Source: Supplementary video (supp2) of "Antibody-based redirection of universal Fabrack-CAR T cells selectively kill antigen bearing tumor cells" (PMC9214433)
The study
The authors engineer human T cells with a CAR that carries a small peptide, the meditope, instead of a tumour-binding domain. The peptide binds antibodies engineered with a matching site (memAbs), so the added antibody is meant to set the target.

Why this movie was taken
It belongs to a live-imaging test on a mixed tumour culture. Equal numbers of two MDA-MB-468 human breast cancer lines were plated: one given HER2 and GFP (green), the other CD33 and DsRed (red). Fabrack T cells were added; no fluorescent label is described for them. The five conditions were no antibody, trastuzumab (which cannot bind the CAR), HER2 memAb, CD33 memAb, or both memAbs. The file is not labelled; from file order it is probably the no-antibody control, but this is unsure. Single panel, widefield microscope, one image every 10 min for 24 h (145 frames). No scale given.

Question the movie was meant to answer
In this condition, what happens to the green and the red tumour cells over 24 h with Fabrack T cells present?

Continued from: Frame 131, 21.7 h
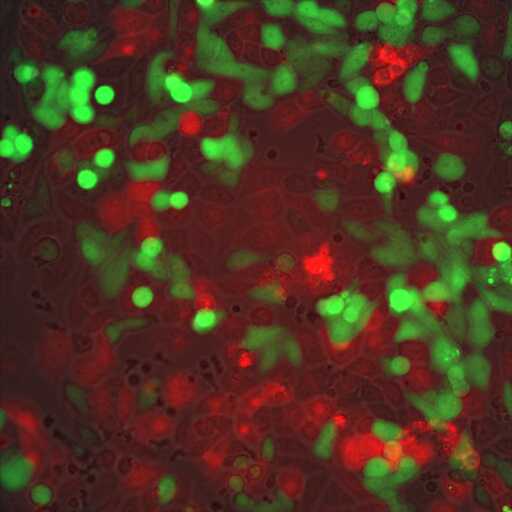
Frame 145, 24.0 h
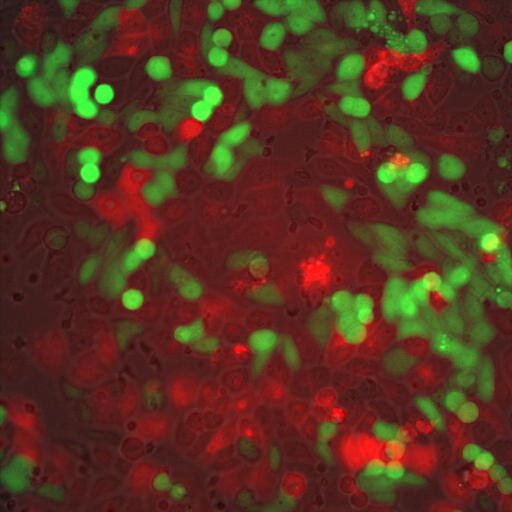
The culture ends its 24 h with both lines alive and the HER2 line still cycling, so the T cells have cleared neither. The GFP sphere above the right-hand chain divides by 22.0 h. A GFP cell near the bottom left rounds by 23.2 h and is two bodies at 24.0 h, probably another division. The four compact GFP bodies at the left edge respread by about 22.5 to 24.0 h, regaining adhesion after mitosis. The rounded upper-left DsRed cell becomes two-lobed by 22.0 h, then compacts again, so its division remains unproven.

Death stays local: a top-right GFP cell breaks into many droplets by 24.0 h, probably apoptosis. The rimmed sphere stays round for over two hours without splitting, favouring swelling or stalled mitosis.

Presumed T cells pass through the gaps without visibly massing on either line. This fits an unbridged CAR, but no antibody and trastuzumab would look alike here, and sporadic T cell kills cannot be excluded.

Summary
Fabrack T cells carry a CAR with a meditope peptide in place of a tumour-binding domain, so a memAb must bridge them to HER2 or CD33 before the CAR can trigger killing. In this culture, neither tumour line was cleared. At 0 h both lines were mostly spread in islands, with small, round, presumed T cells in the gaps. By 2.5 h many of these T cells were elongated and crawling, but they never visibly massed on either line.

HER2/GFP cells divided from about 2.5 h to the end, with bursts near 12–14 h and 20–21 h. CD33/DsRed cells also divided, probably once near 3 h and clearly at 6.8–8.0 h, 14.5–15.3 h and 17.8–18.5 h. Many cells rounded or blebbed but kept their reporter, and several later split or respread; one large DsRed cell blebbed and smoothed early, then stayed mostly knobbly from 7 h without losing DsRed. Death was scattered: a DsRed cell fragmented at 9.8–11.0 h, a GFP clump at the far left at 14.8–17.2 h, GFP bodies at the right at 17.3–18.7 h, and a top-right GFP cell broke into droplets by 24.0 h.

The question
Both lines survive and keep dividing for most of the day, with only local losses and no selective clearance. Compare 0.0, 9.8, 15.3 and 24.0 h, where GFP and DsRed cells persist throughout. Companion movies show what killing looks like in this test: in one, GFP cover falls from about 25% to 5% of the field as GFP cells fragment; in another, DsRed cells shrink to compact remnants; in a third, both lines do. Here GFP cover falls only from about a third to a quarter, mostly between 9 and 14 h as cells round and stack, while bright DsRed cover about doubles. The movie answers only partly why. Survival fits an unbridged CAR, but the frames cannot tell no antibody from trastuzumab, and a second companion movie also keeps both lines. Nor can they show whether the isolated deaths were spontaneous or T cell kills. DsRed is dim and uneven, T cells are unlabelled, and cells cross the field edge, so small differences would need counting and a culture without T cells.

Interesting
First, tumour cells may be clearing dead neighbours. A DsRed cell carries a GFP fragment along with it from 8.3 to about 11.7 h, and GFP cells beside the fragmented DsRed cell gain DsRed spots from about 11 h. Epithelial cells can ingest apoptotic cells in other systems (PMC7448217). My confidence is fairly good for the first, since the two move together, and moderate for the second, because overlap is possible. Confocal stacks or an acid-sensitive reporter would test it.

Second, bright, round GFP cells accumulate. Many divide after about an hour of rounding, but one stays round for about 3 h and another for about 7 h before splitting, and some daughters stay round for hours. Mitotic delay or weak adhesion is probable; T cell cytokines or light stress could contribute. Imaging without T cells, with phospho-histone H3 and adhesion markers, would help.

Third, presumed T cells remain mainly in gaps, and roughly half as many are visible at lower left after 21 h as around 15 h. Without antigen contact they may not stop on tumour cells, and may later leave or die. My confidence is moderate for the location and low for the cause; labelled T cells with a viability dye would decide.

